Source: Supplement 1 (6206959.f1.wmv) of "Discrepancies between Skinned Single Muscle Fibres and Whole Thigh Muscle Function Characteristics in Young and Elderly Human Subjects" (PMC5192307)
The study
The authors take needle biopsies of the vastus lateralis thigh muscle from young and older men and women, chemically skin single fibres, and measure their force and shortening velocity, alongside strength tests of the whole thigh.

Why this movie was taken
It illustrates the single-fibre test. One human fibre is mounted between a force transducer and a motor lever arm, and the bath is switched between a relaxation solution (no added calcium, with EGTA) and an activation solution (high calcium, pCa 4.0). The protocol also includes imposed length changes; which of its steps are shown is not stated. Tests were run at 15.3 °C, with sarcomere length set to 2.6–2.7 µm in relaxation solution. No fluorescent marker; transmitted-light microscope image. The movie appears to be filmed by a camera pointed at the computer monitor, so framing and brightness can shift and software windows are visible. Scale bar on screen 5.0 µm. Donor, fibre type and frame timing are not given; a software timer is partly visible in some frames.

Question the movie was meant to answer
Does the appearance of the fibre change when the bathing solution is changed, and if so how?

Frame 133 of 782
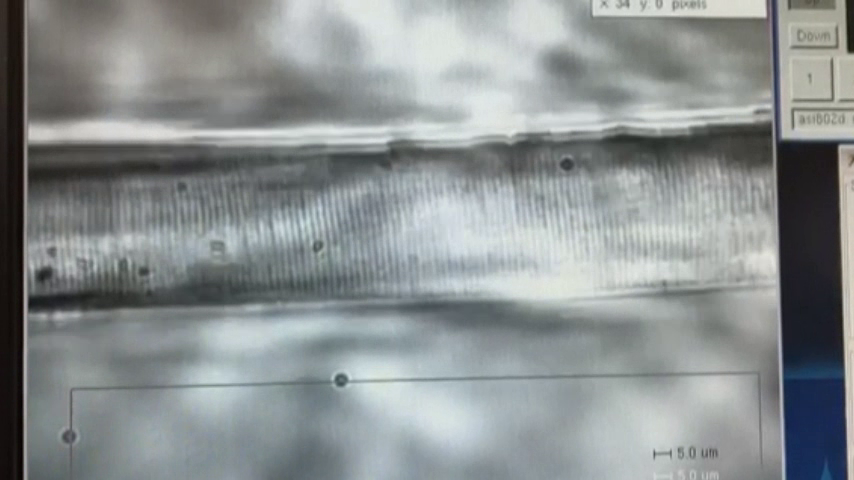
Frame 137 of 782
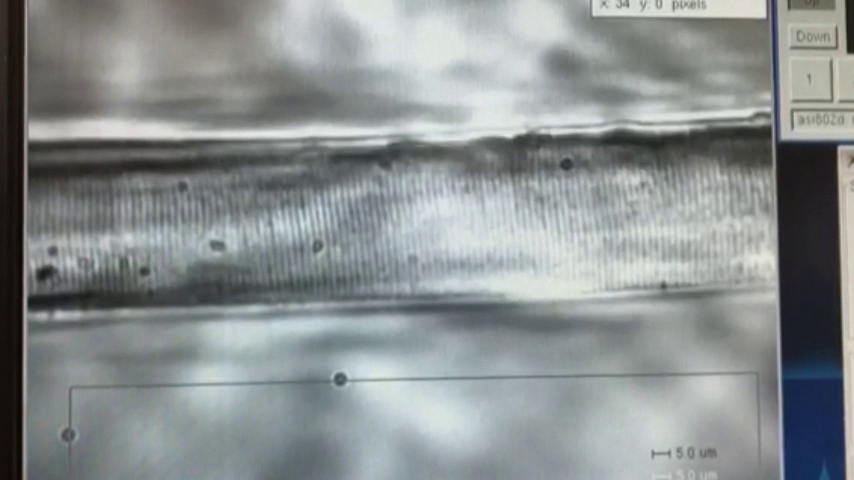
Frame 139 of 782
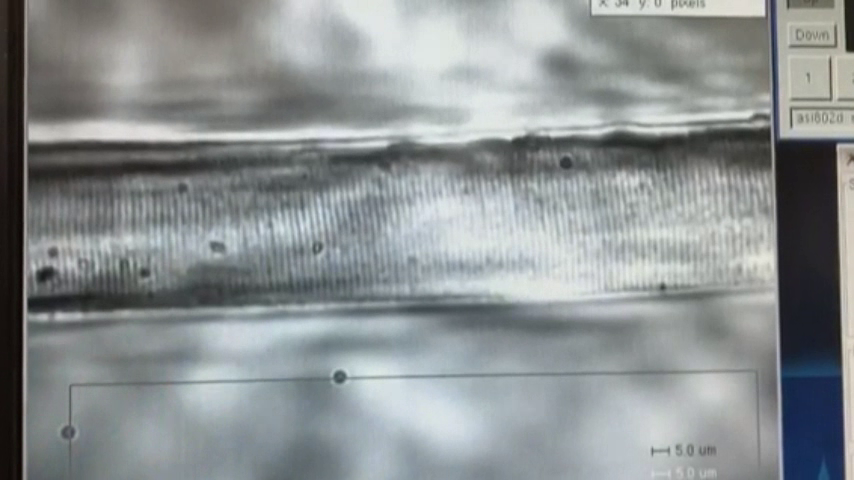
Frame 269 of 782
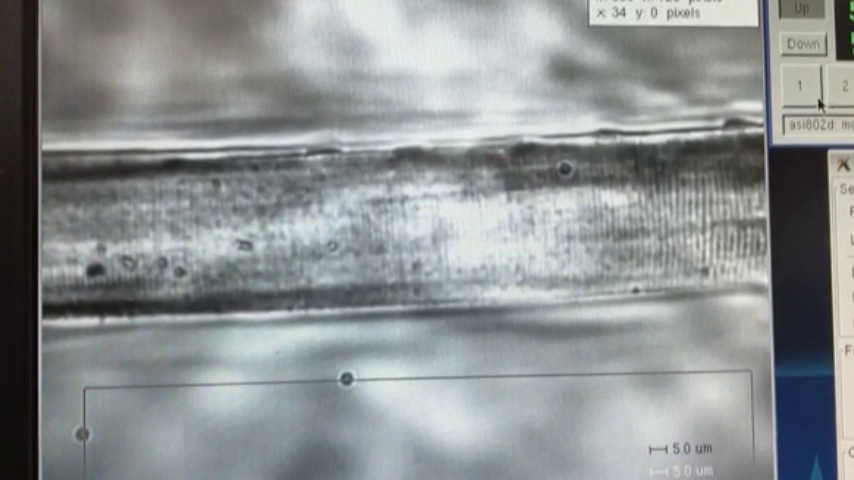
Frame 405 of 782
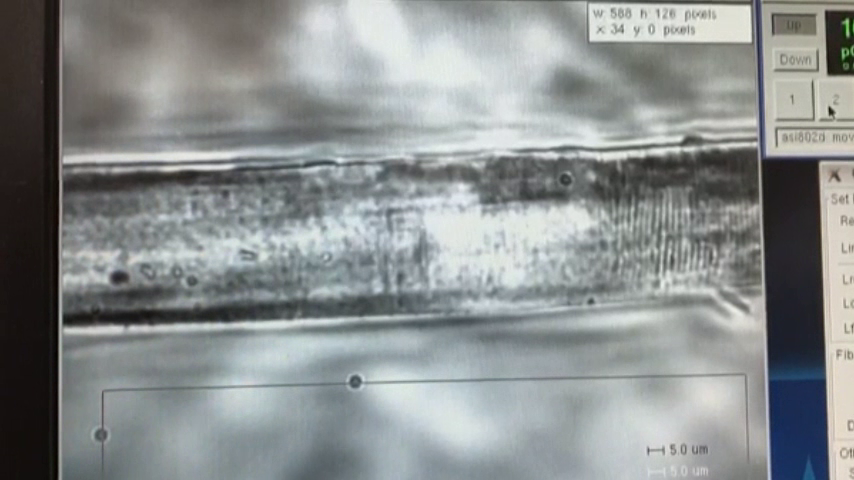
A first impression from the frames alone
One stretch of the fibre does not shorten, and may lengthen, while its neighbour shortens by about 20%. I compared distances with the on-screen measuring box to cancel the change in camera scale. The large dark body and the lower-edge granule converge by about 20%. The axial offset between that granule and the upper-edge bump does not shrink and appears to grow by roughly 5-12%. The stripes in this same stretch stay crisp at resting spacing or slightly more, while stripes elsewhere turn granular. Established knowledge: when sarcomeres in series differ in strength, stronger ones shorten by stretching weaker ones. Inference: this stretch is weaker, damaged, less well permeabilised or later to receive calcium, and is being held or stretched by the rest. The upper and lower edges could also be shearing past each other, because the two landmarks lie on opposite edges.

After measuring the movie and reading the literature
One end of a contracting fibre barely shortens
In one calcium activation of one human muscle fibre, most of the visible length shortened by about 9-15% in roughly 7 seconds while a stretch of about 28 micrometres at one end changed by less than 3%, and the apparent lengthening of that stretch was mostly one edge sliding past the other.

The limits come first. This is one fibre, one activation and no control movie. Force, attachments and calcium arrival were not recorded with it, so the cause of what is seen cannot be tested.

Sarcomeres in a fibre pull on one another in series; if they are unequal, some shorten while others are held or stretched. The first reader thought one end of the view did the latter.

The movie is a hand-held recording of a monitor. I registered frames 123-447 on marks fixed to the screen, with residuals mostly below 0.8 px and a 7-8% zoom removed. Charts of each line over time then show the fibre's texture moving smoothly, down to single stripes at the right end.

The contrast is real. From frame 245 to 447 strain in the stretch x=680-770 lies between -2.7 and +1.9% in 6 of 6 measurable rows, while the rest of the fibre shortens by 9.4-14.5% in 14 of 14 row-segments measured identically. Landmarks agree: three of three same-edge or near-edge pairs in or near the end change by less than 3%, and body-to-granule falls 20% from frame 139. Independent patch tracking gives -10 to -13% elsewhere and about zero in the stretch, but with errors near 5%; its upper rows alone would allow some shortening. The reader's own refuting test therefore did not refute the non-shortening. The boundary needs moving, since the lower granule sits in a transition zone.

The lengthening mostly fails. The reader's two landmarks lie on opposite edges and separate by 13%, but displacement grades steadily across the fibre, from -52 px at the upper bump to -66 px near the lower edge, and a second cross-edge pair changes in the opposite sense. That is shear or twist. The lower half may lengthen by 1-2% (two of six rows beyond two standard errors), while the upper rows shorten 2-3%. Single-stripe gaps widened in 6 of 20 cases and narrowed in 5 of 20, so I do not claim stretched sarcomeres.

Stripes in this end were about 10% longer than in the adjoining region before and early in activation, so the end differed from its neighbour from the start. Weak, damaged, poorly skinned or attachment-side material would fit, but the opposite end also began with long stripes and shortened normally.

The source paper, with all figures and tables examined, reports no regional strain. The nearest opened papers describe growing sarcomere inequality in active whole muscle and inequality in isometric myofibrils. This is a clean single example of a known behaviour: in this fibre, one resting sarcomere length did not describe the activated state.

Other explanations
(1) Edge shear alone, with the stretch shortening like the rest (the reader's refuting case): rejected; 6 of 6 rows and 3 of 3 same-edge/near-edge pairs stay within 3%. 0.03.
(2) Shear or twist as the source of the apparent LENGTHENING: supported by graded displacement and two cross-edge pairs changing in opposite senses. 0.9.
(3) Camera zoom or oblique filming: removed by screen marks; the contrast is within the same frames. Could bias absolute periods, not a 10% strain difference. 0.03.
(4) Focus or bath change: breaks tracking before frame 245; tracks used start after it. It could make the out-of-focus upper bump an unreliable surface mark, but interior rows show shear too (about 6 px). 0.05 for the strain contrast.
(5) Late calcium entry or poor skinning of the end: untested. No catch-up by frame 447, on-screen timer about 11 s. 0.2.
(6) Force-length effect of longer starting sarcomeres: the scale bar gives about 2.0-2.2 um against the paper's 2.6-2.7 um, so calibration or length setting is uncertain; left end argues against. 0.1.

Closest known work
Nearest opened: PMC5725405 (passages), sarcomere lengths become more non-uniform on activation in intact mouse tibialis anterior; its introduction cites large length variation in single fibres and increased dispersion in activated myofibrils. Same: activation increases inequality. Differs: intact whole muscle, not stripes followed through one skinned human fibre. What is left as new is only this instance, with a measured strain contrast.

PMC4821266 (opened, passages): rabbit myofibrils, large inequality in isometric contraction. Same: inequality in series without imposed stretch. Differs: isolated myofibrils at about 2.8 um.

PMC7235410 (abstract only): lengths become more uniform with time in intact muscle-tendon units; opposite trend.

PMC5704075 and PMC4400131 (opened, passages): single-fibre mechanics using an average length or one selected region; no regional strain in the passages read.

Established knowledge, not confirmed by a paper opened here: end compliance and weak ends are a familiar problem in skinned fibres.

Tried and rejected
Stretching of a few stripes (7-9%): dropped after counting all gaps, 6 of 20 grew and 5 of 20 shrank. Back-tracking from frame 245 through the focus change: body2 and bump jump to neighbouring features, values not used. Local Fourier periods after frame 245 fail in the granular region (peaks pinned at the search limit), so no sarcomere length is claimed there. Relaxation phase: first registration failed (5-19 px); the repeat has two weak fiducials (NCC 0.47, 0.57; residual 0.7-1.0 px). Its periods, 7.5-7.8 px at x about 680 against 6.0-6.3 at x=560-600, come with modest peak strengths and are indicative only. Frame 1 is about 4% larger in scale, by a weak label match (0.33). Searches for skinned-fibre end compliance gave no direct match.

